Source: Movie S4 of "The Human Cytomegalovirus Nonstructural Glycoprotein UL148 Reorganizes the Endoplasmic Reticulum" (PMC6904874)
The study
UL148 is a viral glycoprotein resident in the endoplasmic reticulum (ER) and was already known to activate the unfolded protein response. The authors study how UL148 relates to the ER, in infected cells and when expressed alone, and test the role of stress signalling with drugs.

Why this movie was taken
It is one of a set comparing drug treatments with a vehicle (DMSO) control. Human ARPE-19 epithelial cells (i148GFP), not infected, make UL148 fused to GFP (green) after doxycycline, 100 ng/ml, is added. Here they are also given 1.1 µM GSK2606414, an inhibitor of PERK, the kinase that phosphorylates eIF2α during ER stress. Live imaging, 60× oil objective, single panel. The caption gives 2 to 19 h after doxycycline; the printed clock runs from about 3 h 56 min to 18 h in the usable frames, and its zero point is not stated. Scale bar 50 µm. The treatment is not labelled in the frames; it is taken from the caption and file number.

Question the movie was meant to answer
How do the level and distribution of UL148-GFP in the cells behave over time when PERK is inhibited?

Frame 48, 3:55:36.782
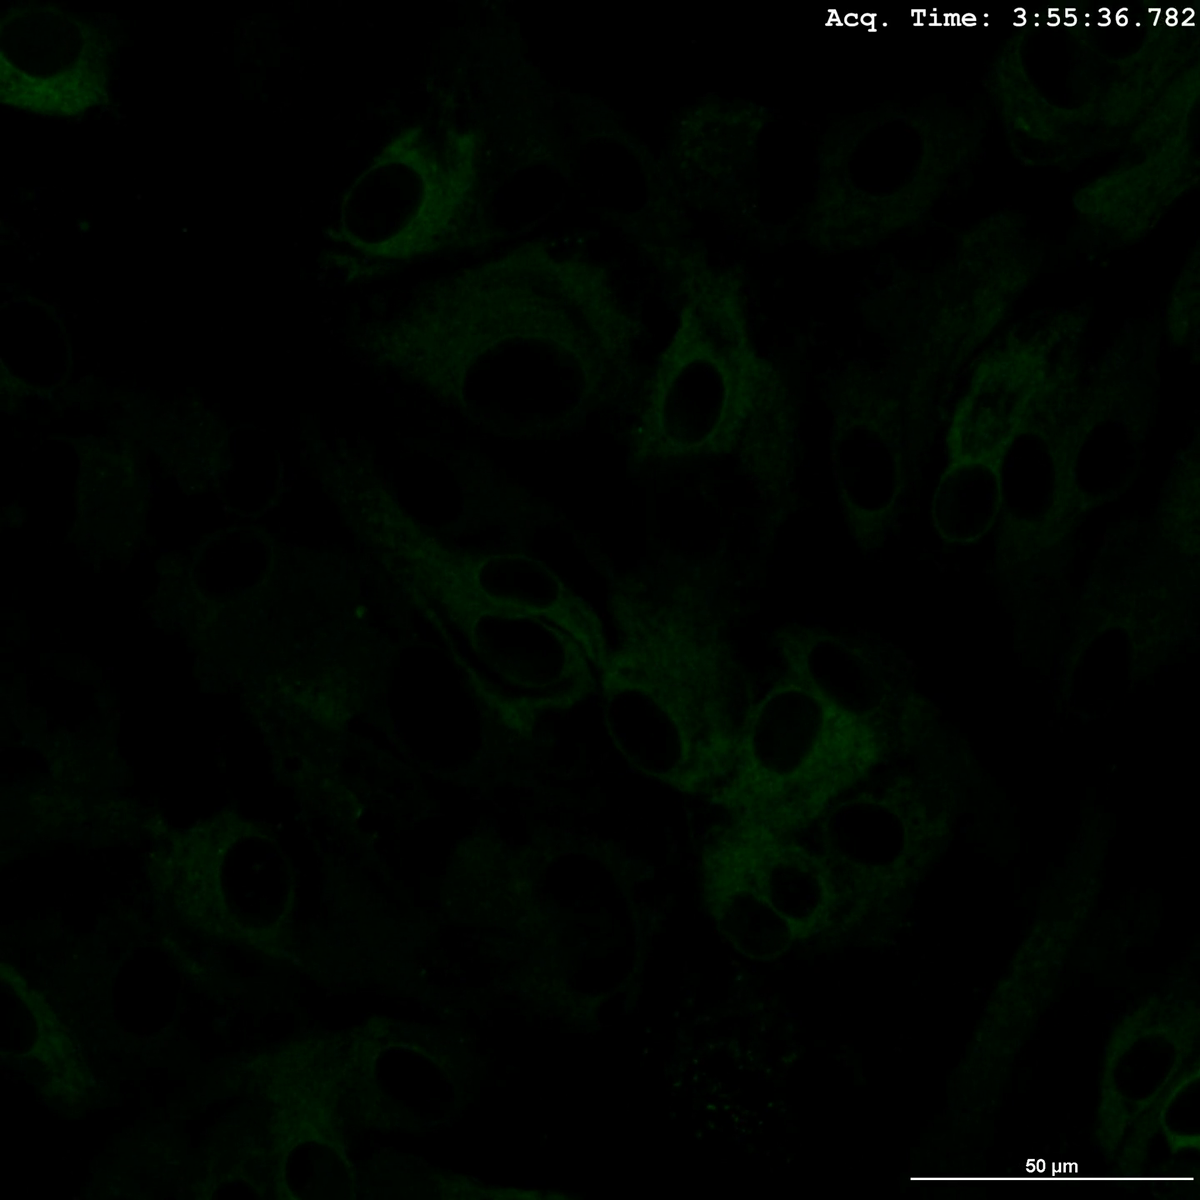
These ARPE-19 epithelial cells are in the early phase of making UL148-GFP: doxycycline has switched on the transgene, and ribosomes on the ER feed the glycoprotein into that organelle, where it resides. The fusion protein now fills a faint, fairly even, finely textured cytoplasmic network and rings the nuclei, while the nuclear interiors stay dark. That is the pattern of ordinary ER continuous with the nuclear envelope, and I see no large UL148 accumulations yet. Expression is uneven, with a few cells well ahead of barely detectable neighbours, probably because they differ in transgene induction. One dim cell below the central cluster has only scattered specks. Similar specks are visible in other cells in the nearly black opening frames, before the ER network can be seen, so these are more likely autofluorescent lysosomes than UL148 deposits.

UL148 is known to trigger the unfolded protein response. Normally PERK, a sensor in the ER membrane, answers a folding overload by phosphorylating eIF2α, which slows most protein synthesis and favours translation of stress-response factors such as ATF4. GSK2606414 should block that arm, leaving the ATF6 and IRE1 arms available. The movie therefore asks whether, without PERK signalling, UL148 keeps building up and whether it stays spread through the ER or gathers into distinct structures.

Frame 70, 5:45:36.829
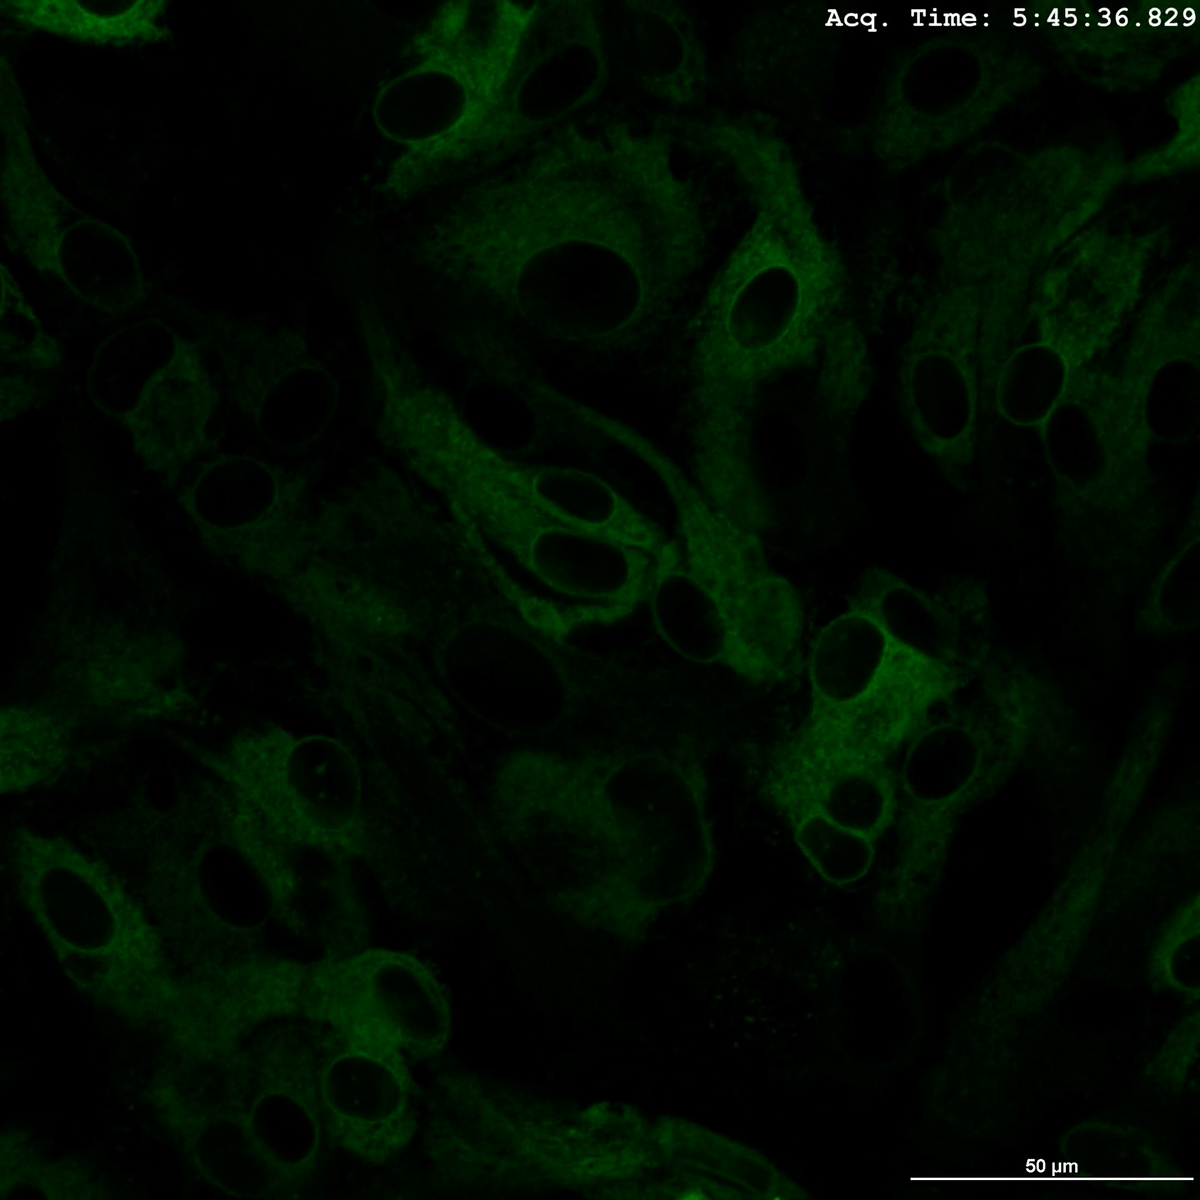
The cells keep making UL148-GFP faster than they lose it, so the glycoprotein builds up in the ER. The signal climbs steadily through the interval with no plateau, and cells barely detectable before now show a clear cytoplasmic network. Early and late expressers rise together, though still unequally. Continued synthesis and maturation of GFP already made probably both contribute. Ongoing translation would fit blocked PERK signalling, but this movie alone cannot show that the inhibitor causes the rise.

The added protein still spreads through the finely textured ER and the nuclear envelope, whose rims now stand out in many cells, partly perhaps from a small focus change. I see no convincing large accumulations, so this higher load has not yet visibly reorganised UL148. In the study's DMSO movie, by contrast, a few strong expressers already carry bright puncta at this clock time. That hints at slower clustering with the inhibitor, although each condition is one field and those DMSO cells are also relatively bright.

The specks in the dim cell below the central cluster have not grown or brightened while neighbouring cells have, as expected of autofluorescent lysosomes rather than growing UL148 deposits.

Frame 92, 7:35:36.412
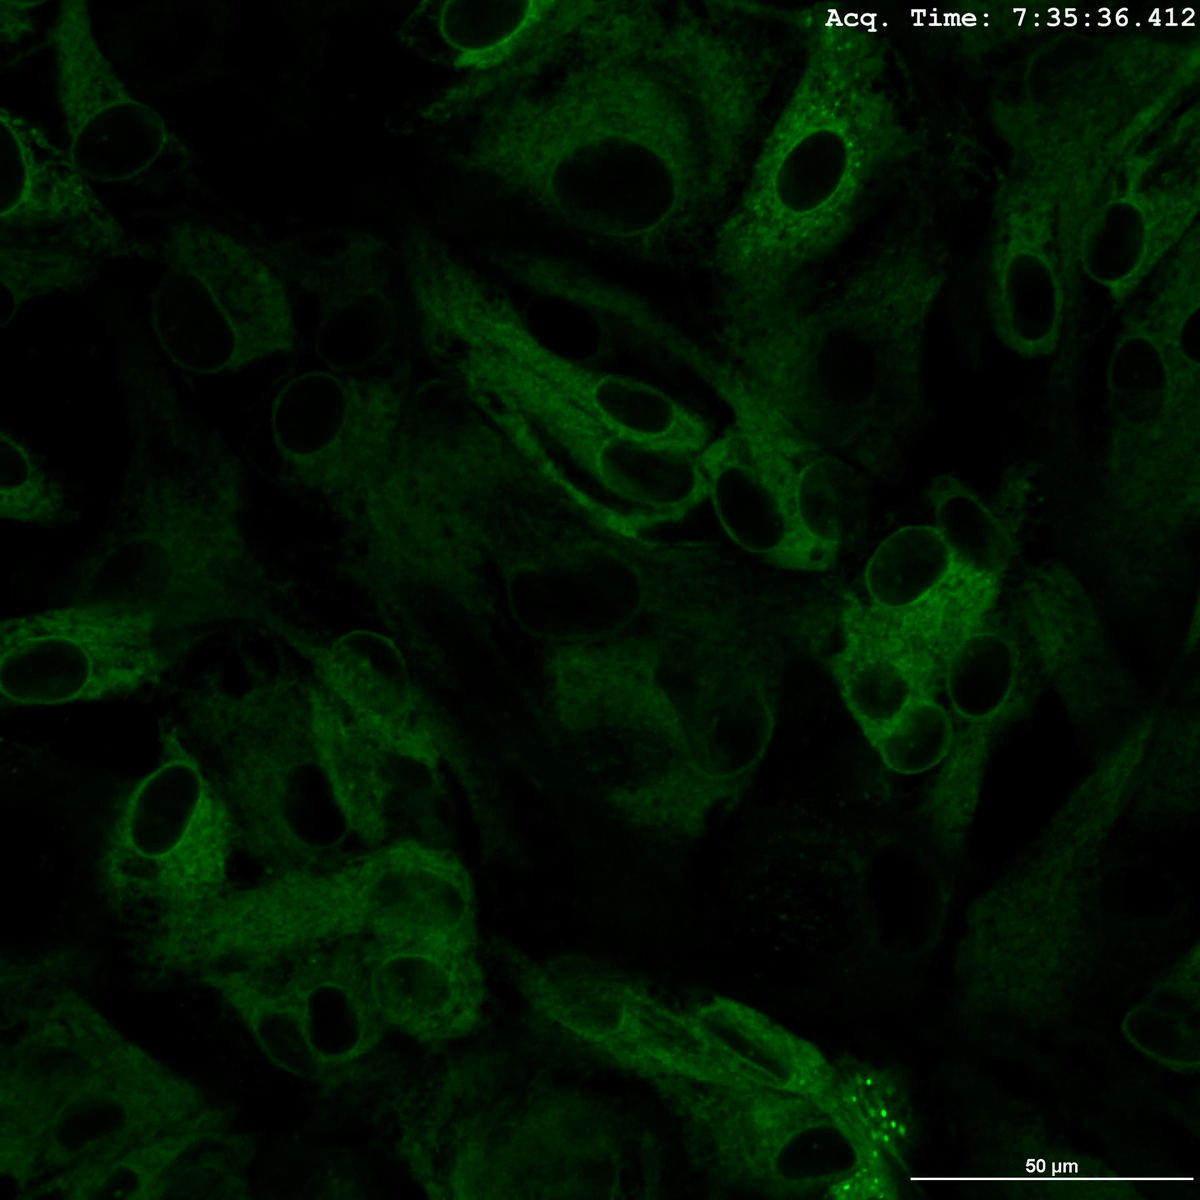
The cells keep loading UL148-GFP into the ER, and most still hold it as an even network continuous with the nuclear envelope, now brighter than before. The rise remains gradual, so synthesis and GFP maturation still outpace loss.

A few cells begin to depart from that pattern. The elongated expresser beside the large-nucleus cell was smooth earlier, but by about 7:15 its ER looks grainy, and now fine bright dots lie around its nucleus. UL148 is probably clustering locally within the ER there. A cell at the lower edge carries larger, brighter puncta; field drift brought more of it into view, so I cannot time their onset.

Expression level alone does not explain these puncta, because the bright multinucleate-looking cluster stays nearly smooth. Incomplete PERK inhibition, another eIF2α kinase, stress-independent clustering or delivery to lysosomes are all possible. The DMSO movie forms similar puncta, and in more cells by this clock time, so clustering does not need the drug. Without an ER or lysosome marker, the movies cannot choose among these routes. So far, puncta are the exception here.

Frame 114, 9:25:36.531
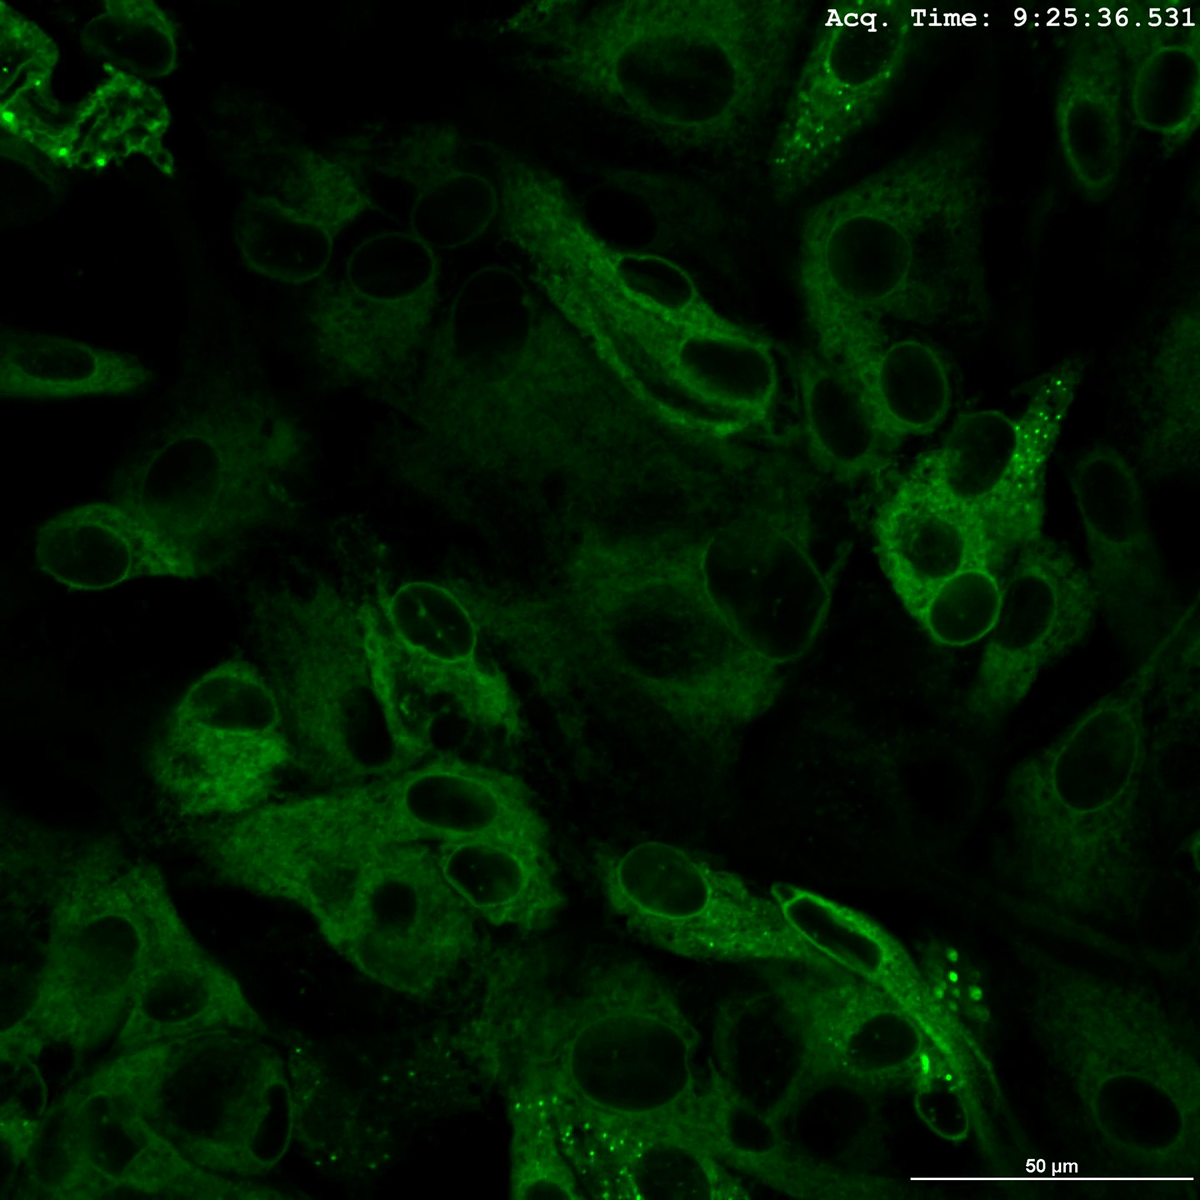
UL148 is now shifting from an even ER network into discrete accumulations in more cells, though most still hold it smoothly in the ER and nuclear envelope. The multinucleate-looking cluster turns grainy by about 8:30, and by 9:25 bright puncta fill one of its tapering processes. So its smoothness last time was a delay rather than an exemption, and a threshold load of UL148 remains possible. The equally well-loaded paired-nucleus cells are still smooth, however, so load is not the whole story.

The upper-left edge cell is dividing. It holds a smooth nuclear rim and scattered UL148 dots until about 8:40; membranes then fold across the nucleus, and by 8:55 the rim is gone. By 9:05 the UL148-laden ER packs into dense sheets around a cleared central region, presumably occupied by spindle and chromosomes, and at 9:25 a deep cleft is splitting the cell. Its sudden bright patches are therefore mainly mitotic ER packing, not a burst of clustering, and the separate dots persist through it. In the cell near the lower edge, puncta become fewer and some larger, perhaps by coalescence, although focus also shifts.

Clustering proceeds despite the PERK inhibitor. The DMSO movie already shows puncta in many cells and some irregular masses at this time, so it appears delayed here, with the caution that each condition is a single field.

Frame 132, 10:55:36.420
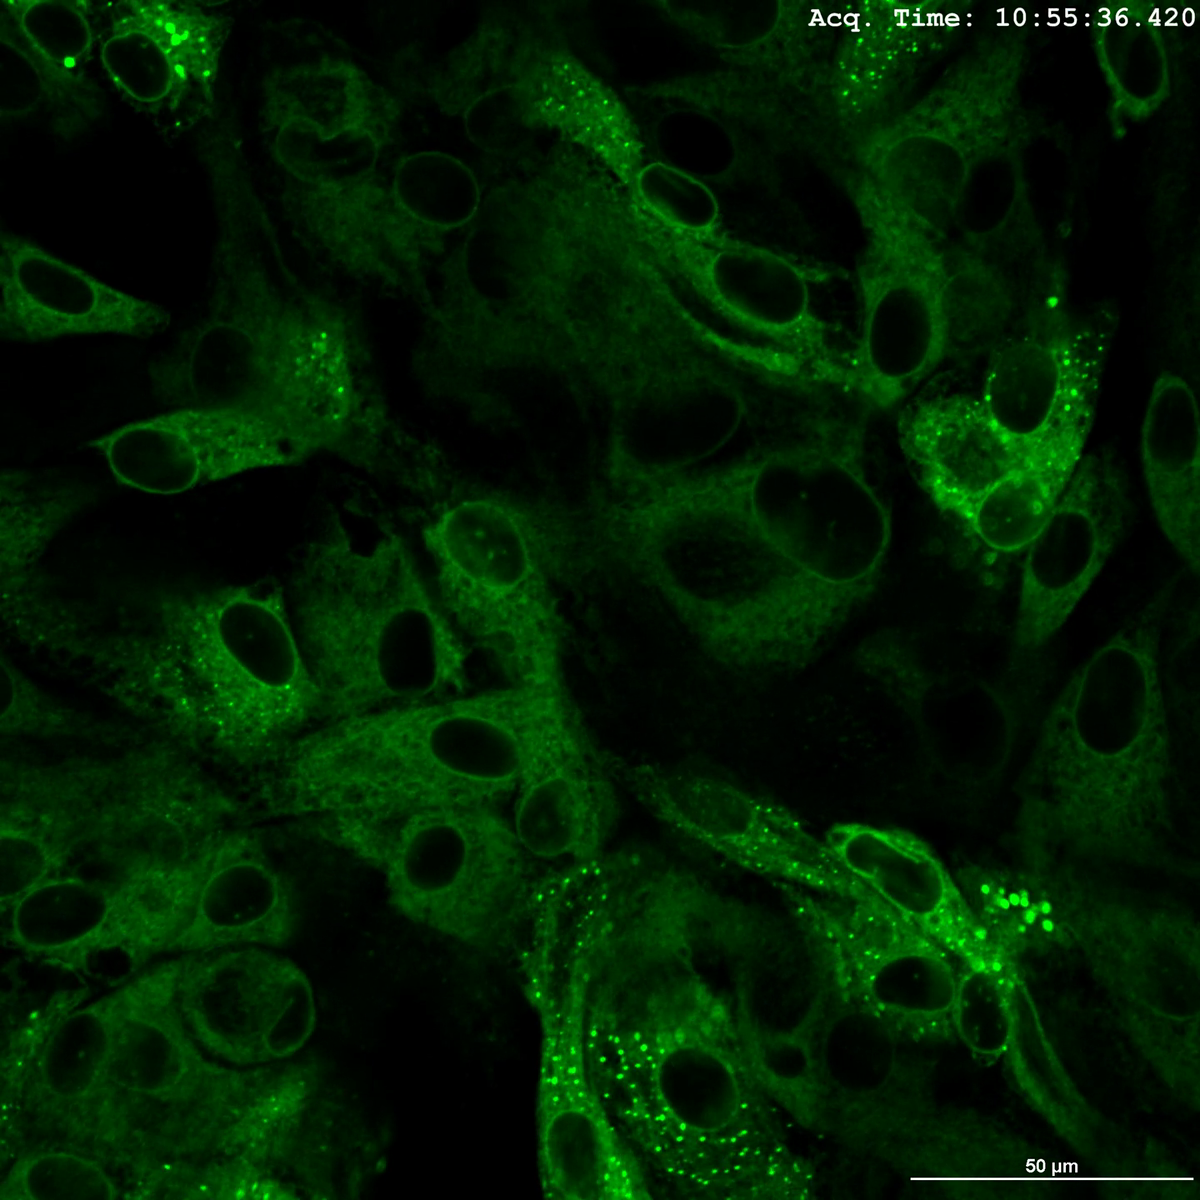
UL148 clustering now spreads to many cells, so puncta are no longer the exception. In the elongated cell beside the narrow-nucleus cell, the few dots already present at 9:25 multiply by about 9:55, and the cell below it follows by about 10:25; dots in both brighten through 10:55. A perinuclear expresser at mid-left and one end of the paired-nucleus cells follow, while puncta spread through the multinucleate-looking cluster. Many dots appear across each cytoplasm at about the same time, which favours local assembly within the ER over delivery to one site, though lysosomes are not excluded.

Nuclear envelopes mostly stay smooth, so clustering seems to favour the peripheral ER. The droplets beside the narrow-nucleus cell become brighter and more numerous, suggesting growth. A well-loaded neighbour of the mid-left cell stays smooth, so bulk load still does not set the timing alone.

The dividing upper-left cell completes its split by about 9:35. Dark nuclear regions reappear in both daughters between about 9:45 and 10:05, and continuous nuclear rims follow. Each daughter keeps several bright deposits, so UL148 clusters are not dissolved by mitosis but are shared out with the ER, and carrying them did not stop this cell from dividing.

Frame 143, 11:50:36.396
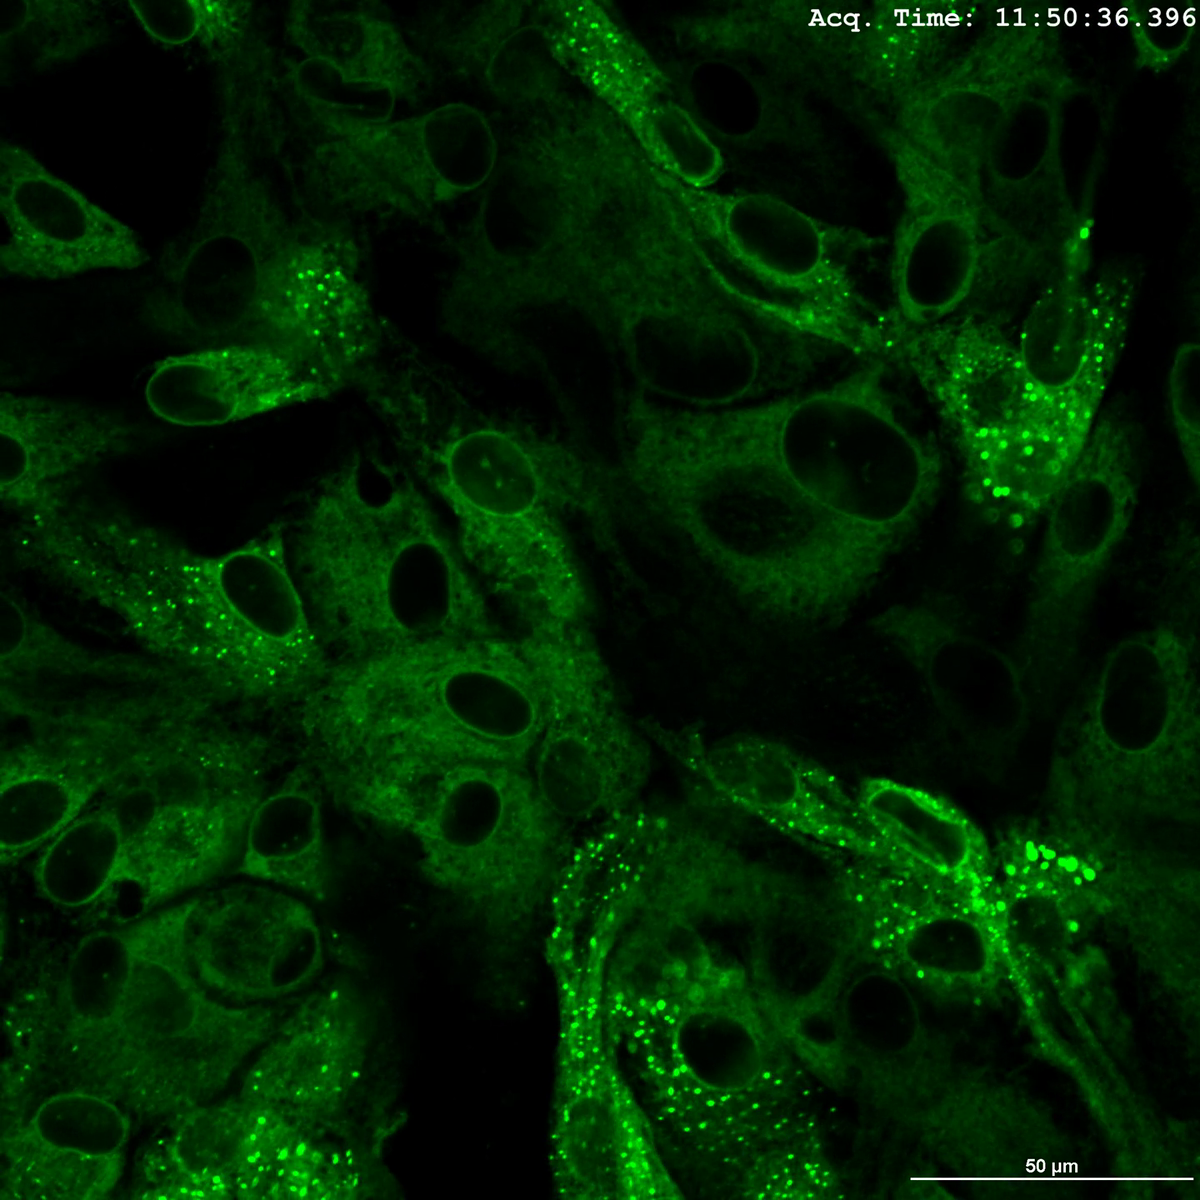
UL148 clustering now enters a coarsening phase in the cells that began earlier. In the multinucleate-looking cluster, fine dots in a bright ER are joined, from about 11:15, by larger, rounder droplets of up to roughly 2 µm at the lower end, while the network between them looks dimmer. Deposits may be growing by fusing or by drawing UL148 from the surrounding ER; a focal shift, suggested by the blurring of the lower nuclear rim, could exaggerate this. The perinuclear expresser at mid-left shows a milder version, with sharper dots scattered farther from its nucleus.

Recruitment also continues: one paired-nucleus cell gains dots along its process, and an elongated cell near the centre turns finely granular beneath a smooth nuclear rim. Central neighbours still hold UL148 evenly. So does the large-nucleus cell next to the multinucleate-looking cluster, a different cell from the large-nucleus one at 7:35, which has left the field.

Most deposits remain small and separate even in long-punctate cells, so assembly outpaces coalescence. In the DMSO movie at this stage several cells hold irregular masses several micrometres across, often beside the nucleus. That suggests merging or crowding is slower with PERK inhibited, though one field per condition cannot prove it.

